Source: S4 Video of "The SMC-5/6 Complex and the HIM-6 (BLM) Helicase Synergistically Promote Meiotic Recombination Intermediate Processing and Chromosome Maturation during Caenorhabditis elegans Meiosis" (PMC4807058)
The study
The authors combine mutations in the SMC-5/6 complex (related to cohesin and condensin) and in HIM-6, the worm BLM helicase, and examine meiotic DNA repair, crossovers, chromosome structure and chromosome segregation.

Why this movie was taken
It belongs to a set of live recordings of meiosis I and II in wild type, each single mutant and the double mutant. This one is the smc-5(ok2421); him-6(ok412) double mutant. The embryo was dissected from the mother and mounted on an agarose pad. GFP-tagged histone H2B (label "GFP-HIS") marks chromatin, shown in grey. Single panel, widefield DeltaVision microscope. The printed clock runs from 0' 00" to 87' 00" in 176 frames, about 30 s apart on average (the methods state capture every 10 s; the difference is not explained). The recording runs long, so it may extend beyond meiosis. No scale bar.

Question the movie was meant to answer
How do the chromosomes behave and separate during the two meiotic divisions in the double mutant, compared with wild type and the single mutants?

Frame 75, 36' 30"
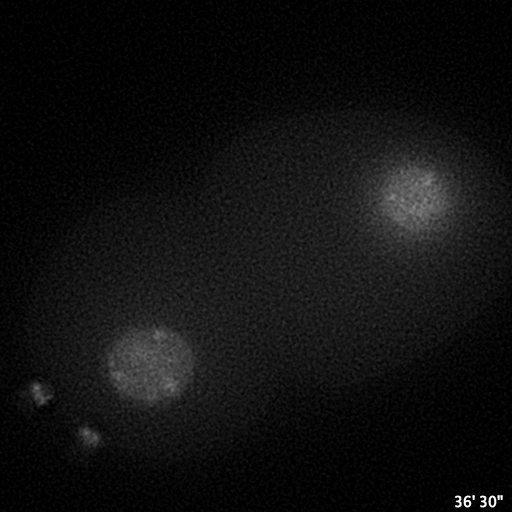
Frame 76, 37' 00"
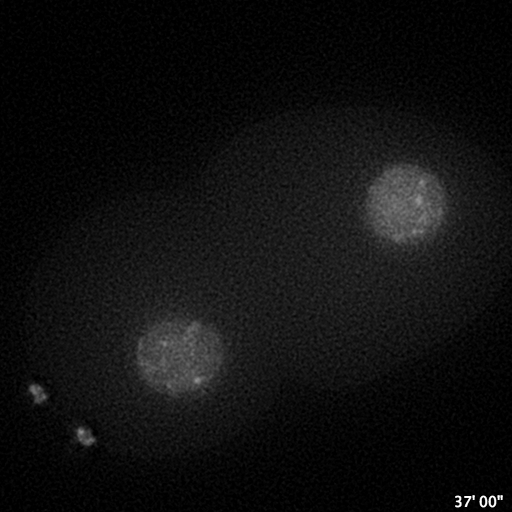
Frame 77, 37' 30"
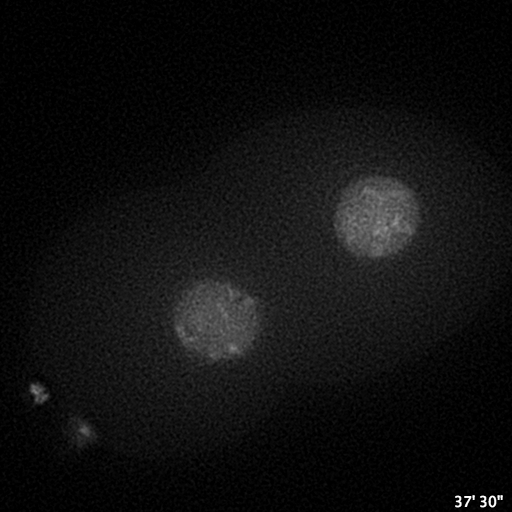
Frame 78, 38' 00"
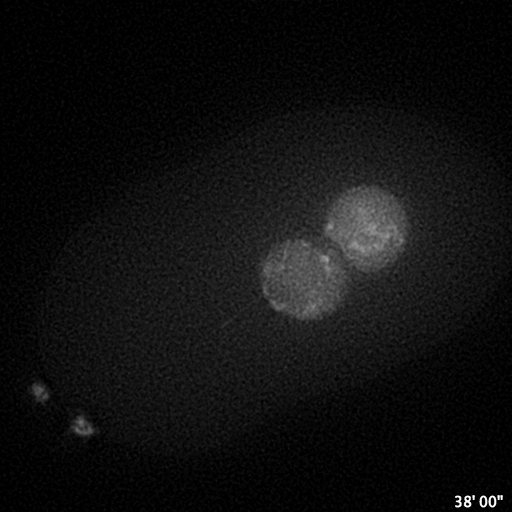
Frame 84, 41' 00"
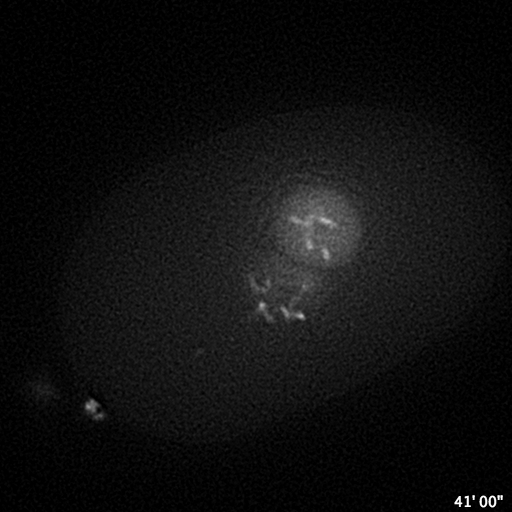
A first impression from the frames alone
The maternal pronucleus loses its nuclear histone pool and shrinks about two minutes before its partner. Seen: the two pronuclei are similar in size when they meet at 38' 00". By 39' 30" the maternal one is smaller and dimmer inside, with chromatin threads around its rim, while the adjoining sperm pronucleus is still round and filled with diffuse GFP-H2B. At 41' 00" the maternal chromosomes lie in an open cluster, and the sperm pool is not cleared until about 42' 00". Established: in wild-type zygotes the two envelopes normally break down nearly together in the shared cytoplasm. Inference: the loss is local to the maternal nucleus, so a rupture or weak envelope is more likely than early mitotic entry of the whole cell. A DNA tether to a polar body, dynein pulling on a defective envelope, or a late sperm nucleus are all possible. Damage passed from meiosis to the envelope of the next nucleus would be an unexpected consequence.

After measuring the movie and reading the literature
One embryo's egg pronucleus leaks before its partner
In the one filmed worm embryo lacking two DNA-untangling factors, the egg-derived nucleus began losing its stored histone 2 to 2.5 minutes before the sperm-derived nucleus touching it, with chromatin sticking out on the side that faces the polar body.

What cannot be tested comes first. There is one double-mutant movie, one focal plane and no envelope marker, so leakage is read from histone alone and its cause is inferred.

Nuclei in the worm zygote store soluble histone behind an intact envelope; when the envelope opens for mitosis the histone escapes, a readout already used to time permeabilization (PMC10355831). Egg and sperm pronuclei share one cytoplasm and should open almost together.

In this embryo (1 of 1) they do not. Both pronuclei meet at 38'00", equal in size. The maternal pool then falls steadily, from 48 to 29 grey levels by 40'30", while the touching paternal pool stays at 67-78 and starts to fall only at 41'00". The first maternal drop is within control scatter, so the secure lag is 2-2.5 minutes. The maternal outline stays sharp, and its total signal, chromosomes included, falls 36% while the paternal rises 11%. Focus, bleaching and histone moving onto chromosomes do not explain it. Shrinkage is less certain: fitted radius falls but area hardly does.

An early maternal loss appears in 0 of 3 control embryos, one per genotype. In wild type and him-6 the sperm nucleus falls together with or slightly ahead of its partner. Wild-type and late smc-5 nuclei overlap, so those controls are imperfect.

Why this nucleus? In meiosis II the maternal chromosomes separate poorly from the second polar body, and the new pronucleus lies against it for minutes. The leak follows a jump of about 98 pixels in 30 s. A chromatin spike then projects from the nucleus in 5 of 5 frames, at 138-150 degrees, matching the polar body's direction. That spike is seen. A tether is not: no continuous thread is visible, none during frames 75-77 of migration, the faint line at meeting fails a stricter noise test, and the spike is strongest after movement stopped, so it could be chromatin escaping through a hole.

The nearest known result is chmp-7; baf-1(L58R), with leaky egg-derived beside normal sperm-derived pronuclei (PMC10668030). There the barrier fails from the start. Here the maternal pool grew for over ten minutes first, favouring late damage. What is left as new is that late leak in a DNA-repair double mutant.

The source paper reports meiotic bridges but, in the passages and figures read, nothing on pronuclei. The finding is real and local in one embryo. Whether the genotype causes it, and whether through a tether, is untested; more double-mutant embryos with an envelope marker, and the brc-1 triple mutant, would decide.

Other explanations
1. Weak envelope from faulty post-meiotic hole closure, without a tether (about 22%). For: the egg-derived pronucleus alone seals a spindle hole (PMC10668030), and its pool is lower beforehand. Against: the pool rose from 13.6 to 49.1 over frames 54-76, so the barrier worked for over 10 min. It could still tear at meeting.
2. Normal mitotic breakdown beginning early on the maternal side, or a delayed sperm nucleus (about 13%). For: chromosomes are condensed. Against: three of three controls lack an early maternal loss, and the meeting-to-clearance time (3.5-4 min) is about as in wild type, so the sperm nucleus is not late.
3. Photodamage or mounting pressure in one embryo (about 8%). Cannot be excluded with n=1.
4. Focus drift (under 5%): outline sharp to frame 83, touching partner in focus.
5. Histone moving onto condensing chromosomes (under 5%): total maternal signal falls 36%.
6. Bleaching or display scaling (under 2%): the neighbour brightens in the same frames.

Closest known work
PMC10668030 (opened in passages; nearest): chmp-7; baf-1(L58R) embryos have leaky, misshapen or collapsed egg-derived pronuclei by meeting (about 47% collapsed) while sperm-derived ones look normal in the same cytoplasm. Same asymmetry; differs in that envelope-sealing genes are mutated, the barrier fails from the start, and no chromatin bridge is involved. Left as new: a late leak, after a normal-looking filling phase, in a DNA-repair double mutant (one embryo), with chromatin protruding toward the polar body.
PMC4807058 (source, opened in passages): same movie and meiotic bridges; nothing found on the pronuclear envelope.
PMC6007928 (opened in passages): LEM-3 between dividing meiosis II nuclei and live imaging of linkages; no pronuclear leak in the passages read.
PMC10355831 (opened in passages): uses loss of soluble mCherry-histone to time zygotic permeabilization, which supports the readout; both pronuclei pooled.
PMC4807110 (opened in passages): RMH-1 and SMC-5 act together against inter-homolog links; no pronuclear data in the passages read.
PMC7508374 and PMC5820297 (abstracts only): segregation defects from excess crossovers; LEM-3 cutting mitotic bridges.
From memory, not read: envelope rupture in human cells joined by chromatin bridges, and pronuclear rupture in lamin-depleted worm zygotes under dynein pulling; searches did not return them.

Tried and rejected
Focus drift, bleaching, saturation and transfer of histone onto chromosomes were tested and rejected.
Against or uninformative for the tether: the angular ray test gave a peak of z 4.3 at 150 deg in frame 78, with frames 76, 77 and 79-83 at 2.2-3.8; axis profiles for frames 75-77 show no stretched tether, and frame 85 has a flank value of 4.3, as large as some on-axis peaks; the robust deep-cytoplasm test does not single out the frame-78 line, and control maxima (up to z 9.6, some near nuclei or the embryo edge) make it a poor negative control; the speck is in one frame.
Against shrinkage: half-maximum area nearly constant.
Against a flat control baseline: one-frame dips of about 9-10% in him-6 and wild type.
A check returned no output and was rerun as checks. The smc-5 movie is displayed at 110-200, the others at 110-500, so grey levels are not compared across them.
Changed from the first submission: lag narrowed from "about three" to 2-2.5 min, and tether probability lowered.

